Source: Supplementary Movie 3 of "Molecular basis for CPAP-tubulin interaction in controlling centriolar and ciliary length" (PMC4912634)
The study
The authors examine how the centrosomal protein CPAP binds tubulin through its PN2-3 domain, and what point mutations in that domain do to microtubules in vitro and to centrioles and cilia in human cells and flies.

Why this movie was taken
It is one of a set of cell-free assays comparing wild-type PN2-3 with two mutants. Here the purified mutant is EE343RR (label at top left), in which two neighbouring glutamates, 343 and 344, in the N-terminal part of the human PN2-3 domain are replaced by arginines. It was added to microtubules stabilised with GMPCPP, a GTP analogue that is not hydrolysed. There are no cells. The orange signal is presumably fluorescently labelled tubulin; the text does not name the dye. Single panel, TIRF microscopy, recorded within 10 min after adding the protein; frame interval not given and no clock. The meaning of the white arrowhead is not explained. Scale bar 10 µm.

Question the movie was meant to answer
Do the microtubules change after this mutant PN2-3 is added, and if so, where along them and how fast?

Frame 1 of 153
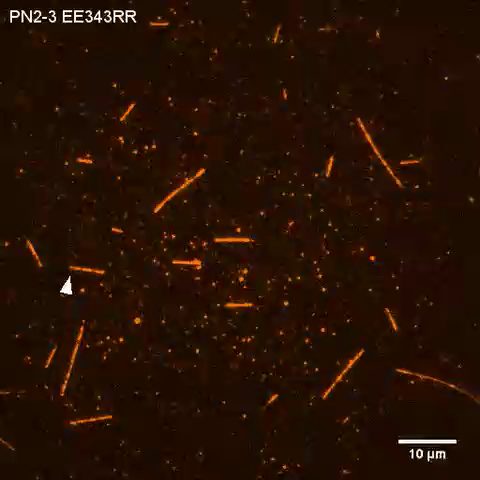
The system is a purified set of microtubules, hollow polymers of αβ-tubulin with β-tubulin exposed at the plus end and α-tubulin at the minus end. In ordinary microtubules, GTP hydrolysis weakens the lattice and permits rapid shrinkage. GMPCPP blocks that step, so these polymers should lose subunits only very slowly by themselves, and marked shortening would point to the added protein.

The study reports that PN2-3 grips β-tubulin in two ways: a C-terminal loop-helix binds the outer surface and an N-terminal helical motif covers the face used for polymerisation. Swapping glutamates 343 and 344 for arginines reverses charge in that N-terminal part, so this assay asks whether PN2-3 can still act on a lattice when its capping contact is disturbed, and whether any action starts at the ends or along the shaft.

For now the microtubules are intact: mostly straight and continuous, from about 2 µm to more than 14 µm long, with no obvious gaps. The one at the arrowhead, which sits at one of its ends, spans roughly 6 µm. Scattered puncta are probably tubulin aggregates or tiny fragments on the glass. Neither polarity nor bound PN2-3 is marked, and since filming began after addition, some change may already have occurred.

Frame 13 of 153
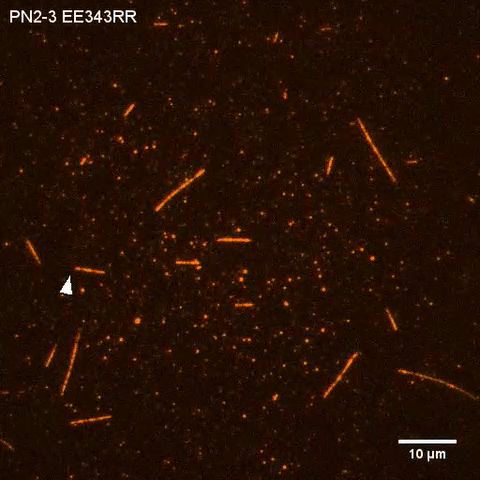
The microtubules are shortening from their ends, probably because the mutant PN2-3 is helping tubulin leave a lattice that GMPCPP should keep stable. Loss is gradual and often lopsided: the arrowhead microtubule drops from about 6 to 5 µm at the marked end while its far end holds, and one of about 4.5 µm loses more than a quarter of its length, almost all from one end. Several long ones also retreat mainly from one end, whereas others barely change. A short stub, under 2 µm long, dwindles and disappears.

The remaining shafts stay continuous, which argues for subunit removal at tips rather than severing. The favoured end could be the plus end, where β-tubulin's polymerising face is exposed, but polarity is unmarked. If PN2-3 is responsible, reversing charge at 343/344 has not abolished its destabilising action. Slow spontaneous loss remains possible without a no-protein control here, since GMPCPP seeds left without free tubulin have shrunk in other assays (PMC11756378), and without a clock no rate can be given.

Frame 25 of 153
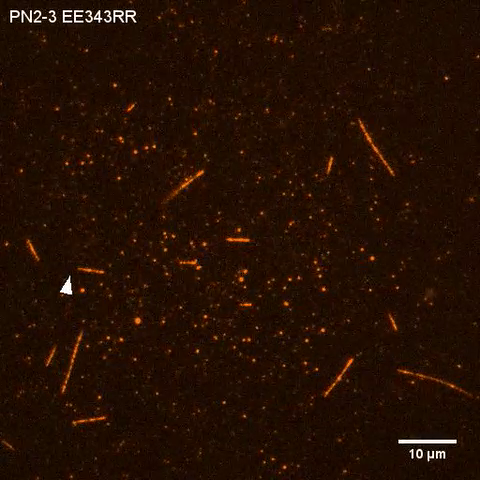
The microtubules keep losing tubulin from their tips, and in many the same end does most of the retreating. The marked end of the arrowhead microtubule recedes from about 5 to 4.4 µm while its partner barely moves, and a central one shrinks gradually from about 5.8 to 4 µm, almost wholly from one side. That persistence fits the lattice's built-in polarity, with one tip probably offering PN2-3 a better purchase or simply shedding subunits more readily. The bias is not absolute: one near the bottom loses a little from both ends, and some hardly change.

Several of the shortest fragments vanish, either by dissolving completely or by detaching from the glass. The long central microtubule that appears to fade at one end is a different case: that tip dims, sharpens and dims again, so it is probably lifting in and out of the TIRF layer, and its loss cannot be measured. No shaft clearly breaks, which again argues against severing.

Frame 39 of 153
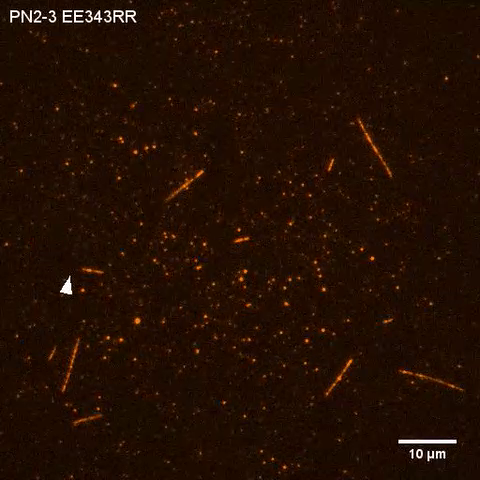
Tubulin loss continues at the tips at roughly the earlier pace in many polymers, and it now eliminates the shorter ones. The marked microtubule drops from about 4.4 to 3.7 µm, again almost wholly from the arrowhead end, while the long curved one loses about 2 µm from its outer tip. Two other long ones, the upper-right and lower-central polymers, nearly stall after each shedding more than 2 µm earlier, so one tip can switch from shrinking to pausing. Because subunits leave only from ends, short polymers still run out first: a fragment of about 3 µm near the centre dwindles stepwise until it is gone.

Four shorter microtubules in separate parts of the field also swivel within about three frames of one another, around frames 36 to 38. Such timing suggests a shared push, perhaps a brief flow, acting on polymers held to the glass by few attachments. One on the left, still about 3 µm long, tilts by roughly 15° and vanishes in the next frame, which fits detachment better than depolymerisation, so disappearances cannot all be credited to the mutant protein.

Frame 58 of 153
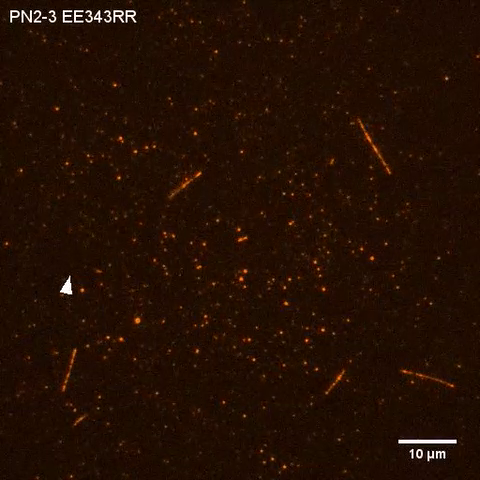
Tip loss is now consuming most of the shorter microtubules, and the preferred end still sets the direction. The marked polymer falls from about 3.7 to 1 µm, almost all from the arrowhead end, faster per frame than before. The long curved one loses only about 1.8 µm over this longer interval, so the quickening is not general. A tip's pace may vary with local lattice defects or PN2-3 occupancy, neither of which is visible here.

Three others lose roughly 2 to 3 µm mainly from one end, including the long lower-left one, whose opposite tip holds, and the lower-central one, which leaves its pause after about frame 44. The upper-right polymer sheds only about 0.5 µm. Since it lost more than 2 µm before frame 25, it is pausing rather than resistant. One in the upper half loses a little from both tips, which suggests that the less favoured end can also release tubulin.

A stub beside the upper-right polymer shrinks gradually to a point, as expected for depolymerisation. A central fragment shortens while pivoting on the glass, and no shaft visibly breaks.

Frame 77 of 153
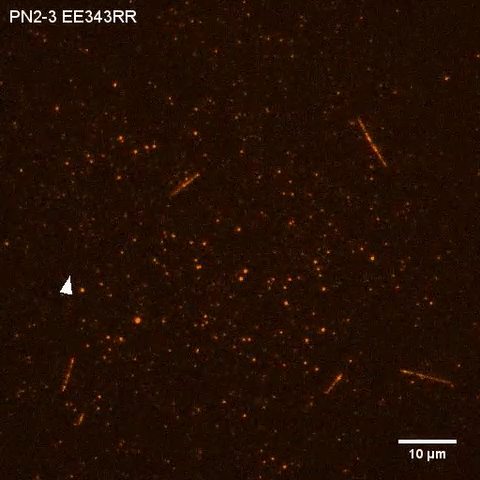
The microtubules go on losing tubulin from their tips, and the marked polymer now runs out: its last stub, about 1 µm, fades away near its original far end. A central fragment shortens to a point before disappearing, so it most likely depolymerised rather than detaching whole.

Six clear microtubules remain. The lower-left one drops from about 7.5 to 6 µm and the upper-right one from about 11 to 9.5 µm, each almost wholly from one end. The upper-right one had nearly stalled but is now among the faster ones, while the long one at lower right loses only about 0.4 µm, its tip resting near a bright spot on the glass. Pace is therefore not a fixed property of each polymer; a tip may slow or speed up as it meets lattice defects or surface attachments, or as PN2-3 occupancy changes. The one in the upper half again retreats from both tips, by roughly 0.9 and 0.4 µm, strengthening the case that either end can release tubulin. The small lower-left fragment pivots as it shortens slightly.

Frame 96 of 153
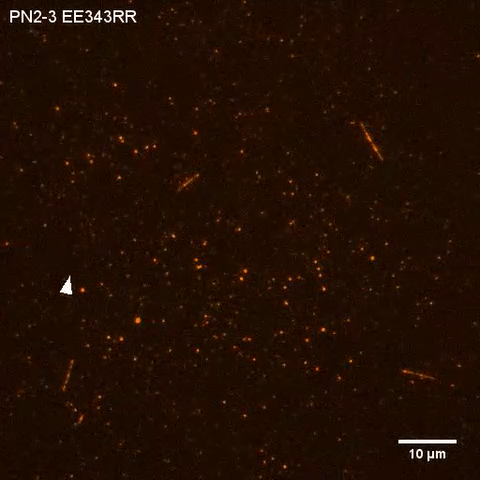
Tubulin loss from the tips continues, but its pace and choice of end shift between polymers. The lower-right microtubule, nearly stalled before, now shrinks steadily from about 9.4 to 5.9 µm, all from its outer tip. A spot remains near that tip's old position, perhaps tubulin stuck to the glass. Its switch from slow to fast supports a local control on release, such as a resistant patch of lattice giving way or more PN2-3 arriving, neither of which is visible.

The upper-right polymer drops from about 9.5 to 7.4 µm, now losing tubulin from both tips, while the upper-half one, which had been losing from both, sheds about 1.4 µm mainly from one. End preference is thus a bias that can change within one polymer. The lower-left microtubule loses only about 0.4 µm.

The lower-central one shortens slowly, then vanishes abruptly while still about 3 µm long, so it probably detached. Five remain, including the small lower-left fragment.

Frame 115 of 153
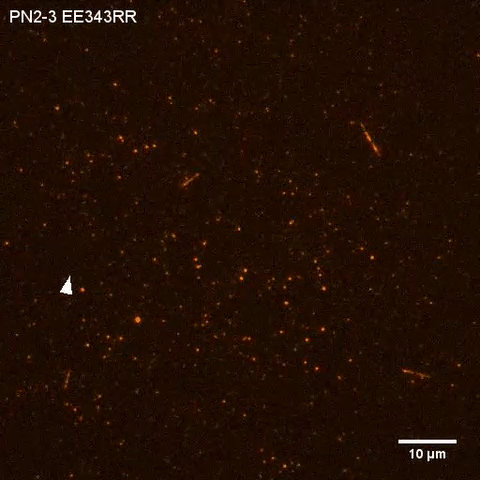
The four longer microtubules keep releasing tubulin, now mostly from one tip each. The upper-right polymer, which had been losing from both tips, holds its upper end and drops from about 7.4 to 6.4 µm from the other. The upper-half one (about 4.5 to 3.6 µm) and the lower-right one (about 5.9 to 5 µm) also recede mainly from a single end. The lower-right one has therefore slowed after its fast phase.

The lower-left polymer, nearly stalled before, now falls from about 5.5 to 3 µm, mostly from its upper tip. Much of that retreat comes early and then pauses, so speed changes within one tip, probably through resistant lattice patches or varying PN2-3 occupancy. Some shafts and puncta also dim, probably by bleaching, which makes faint tips harder to place.

The small fragment below it shrinks to a faint point, so subunit loss at its ends is likelier than sudden release from the glass. Four clear microtubules remain, without visible breaks.

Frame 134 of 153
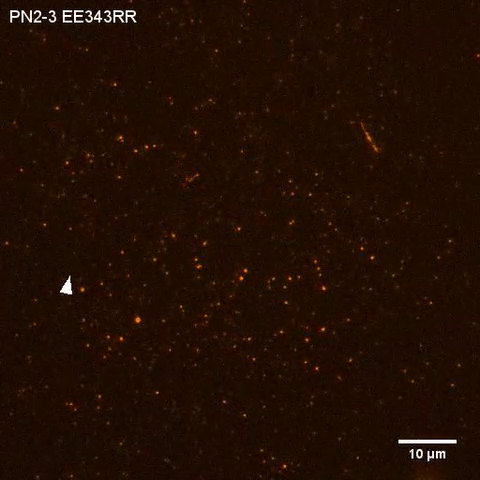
The last microtubules are now being lost in two ways, subunit release at tips and probably release of a whole polymer from the glass. The lower-left microtubule shortens from about 3 to 2 µm by frame 130, as expected for depolymerisation, but its faint stub then turns and is gone by frame 134, so the final loss could be detachment. The lower-right one first sheds roughly 1 µm, then vanishes abruptly at about frame 132 while still about 4 µm long. Its tip had never moved at anything like that pace, so detachment is the likelier cause, perhaps because a shorter shaft keeps fewer anchors. The two losses come within about two frames of each other, which may reflect a shared mechanical disturbance.

The upper-right polymer loses only about 0.5 µm, again from its lower tip while the upper holds, going from about 6.4 to 6 µm. Its slowing fits the earlier view that pace varies within one tip. The upper-half one dims and becomes patchy. Because many puncta fade too, bleaching probably explains part of this, and its small apparent shortening is uncertain. Only these two clear microtubules remain, neither visibly severed.

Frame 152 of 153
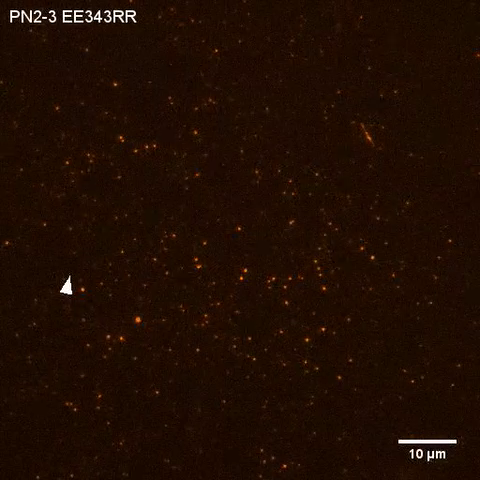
The last surviving microtubule is still releasing tubulin from the same tip: the upper-right polymer goes from about 6 to 4.5 µm, all from its lower end, while the upper end holds. It has picked up again after its slow spell, in line with a pace that varies within one tip. The upper-half microtubule, already patchy, fades to a single spot near one of its former ends. Tip loss toward that spot is probably part of this, but bleaching and partial detachment cannot be separated on so faint a shaft. Many puncta persist, so bleaching alone is unlikely to account for it.

By the end nearly the whole population is gone, mostly by gradual, end-biased shortening without visible severing. The mutant PN2-3 therefore probably still destabilises GMPCPP microtubules from their tips, perhaps through its intact outer-surface contact with β-tubulin. Whether it does so less or more than wild type needs the companion movies and a no-protein control.

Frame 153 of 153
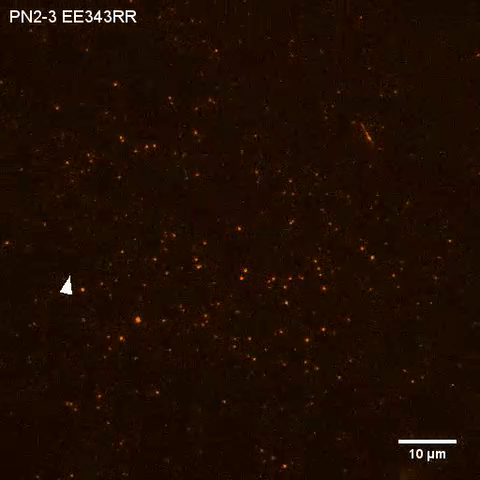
The last clear microtubule, the upper-right polymer, shows no measurable change over this single frame: it still spans roughly 4.5 µm, with both tips in place within the blur. That is what slow subunit release predicts. Its lower tip lost about 1.5 µm over the preceding 18 frames, or less than 0.1 µm per frame, which is too little to resolve in one step. The slight dimming along the shaft is no larger than the flicker of neighbouring puncta, so it does not report tubulin loss.

The movie therefore ends with depolymerisation nearly complete but not finished. The survivor was among the longest polymers at the start, but length alone does not explain why it lasted, since the lower-left polymer began nearly as long. It also stayed attached to the glass and nearly stopped shrinking between about frames 25 and 58. It was slowed, then, rather than spared by whatever drives the loss.

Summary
Microtubules are polar αβ-tubulin polymers. GMPCPP normally keeps them stable, because it blocks the hydrolysis that weakens the lattice. Here they were exposed to PN2-3 EE343RR, whose tubulin-capping contact is altered, and they shortened gradually from their tips. There is no clock, so times are frame numbers.

Shrinkage was evident by frame 13. The arrowhead polymer fell from about 6 µm to 3.7 µm by frame 39 and was gone soon after frame 77, retreating almost wholly from the marked end. Short polymers generally ran out first, as expected if subunits leave only from ends. About six clear polymers remained at frame 77, two at frame 134 and one at the end.

That survivor went from about 14 to 4.5 µm. Length alone does not explain its persistence: the lower-left polymer began nearly as long (about 13 µm) but was gone by frame 134, whereas the survivor nearly stalled between frames 25 and 58. A few polymers vanished abruptly, probably by detaching from the glass, some of them close together in time. No severing was visible.

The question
Microtubules do change after the mutant is added, and the change is at their tips: shafts stay continuous while one end usually does most of the retreating (frames 1, 39 and 77). The other end can also lose tubulin, as the upper-right polymer shows between frames 77 and 96. Long polymers lost on average roughly 0.06 to 0.09 µm per frame, with fast and slow spells.

The companion movies help with cause. With PN2-3 F375A (Supplementary Movie 2), seven clearly tracked polymers kept both tips within about 0.4 µm over 201 frames, so spontaneous loss or illumination is unlikely to explain the shrinkage if conditions matched. With wild-type PN2-3 (Supplementary Movie 1), polymers shrank from their tips too, at roughly 0.01 to 0.03 µm per frame. The mutant therefore keeps the destabilising activity, and would be the faster of the two if frame intervals and protein concentrations were equal, which is not stated. Absolute rates, whether the favoured tip is the plus end, and a no-protein baseline remain open.

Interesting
1. Tubulin loss is strongly lopsided. Between frames 1 and 77, one tip accounts for roughly four-fifths or more of the loss in several long polymers, and many polymers in the wild-type movie are lopsided too, so the mutation does not create the bias. PN2-3 may act better where β-tubulin is exposed, or that tip may simply be less stable. I am confident of the bias, not its cause. Polarity-marked seeds, with and without protein, would test it.

2. A single tip changes pace. The lower-right polymer nearly stalls between frames 58 and 77, loses about 3.5 µm by frame 96, then slows; the upper-right one shrinks, stalls and resumes. Lattice defects or changing PN2-3 occupancy could explain this. I am fairly confident of the pace changes but guessing at the cause. Labelled PN2-3, followed in two-colour TIRF, could relate occupancy to speed.

3. Some pauses coincide with spots that stay put after the tip has passed, as in the lower-right polymer around frames 60 to 77 and the lower-central one around frames 25 to 44. A surface attachment might hold the lattice there. Confidence is low: spots along the former tracks are not clearly more common than on parallel lines nearby, so chance overlap is possible. Labelling the anchors and testing pause positions against randomised ones would help.

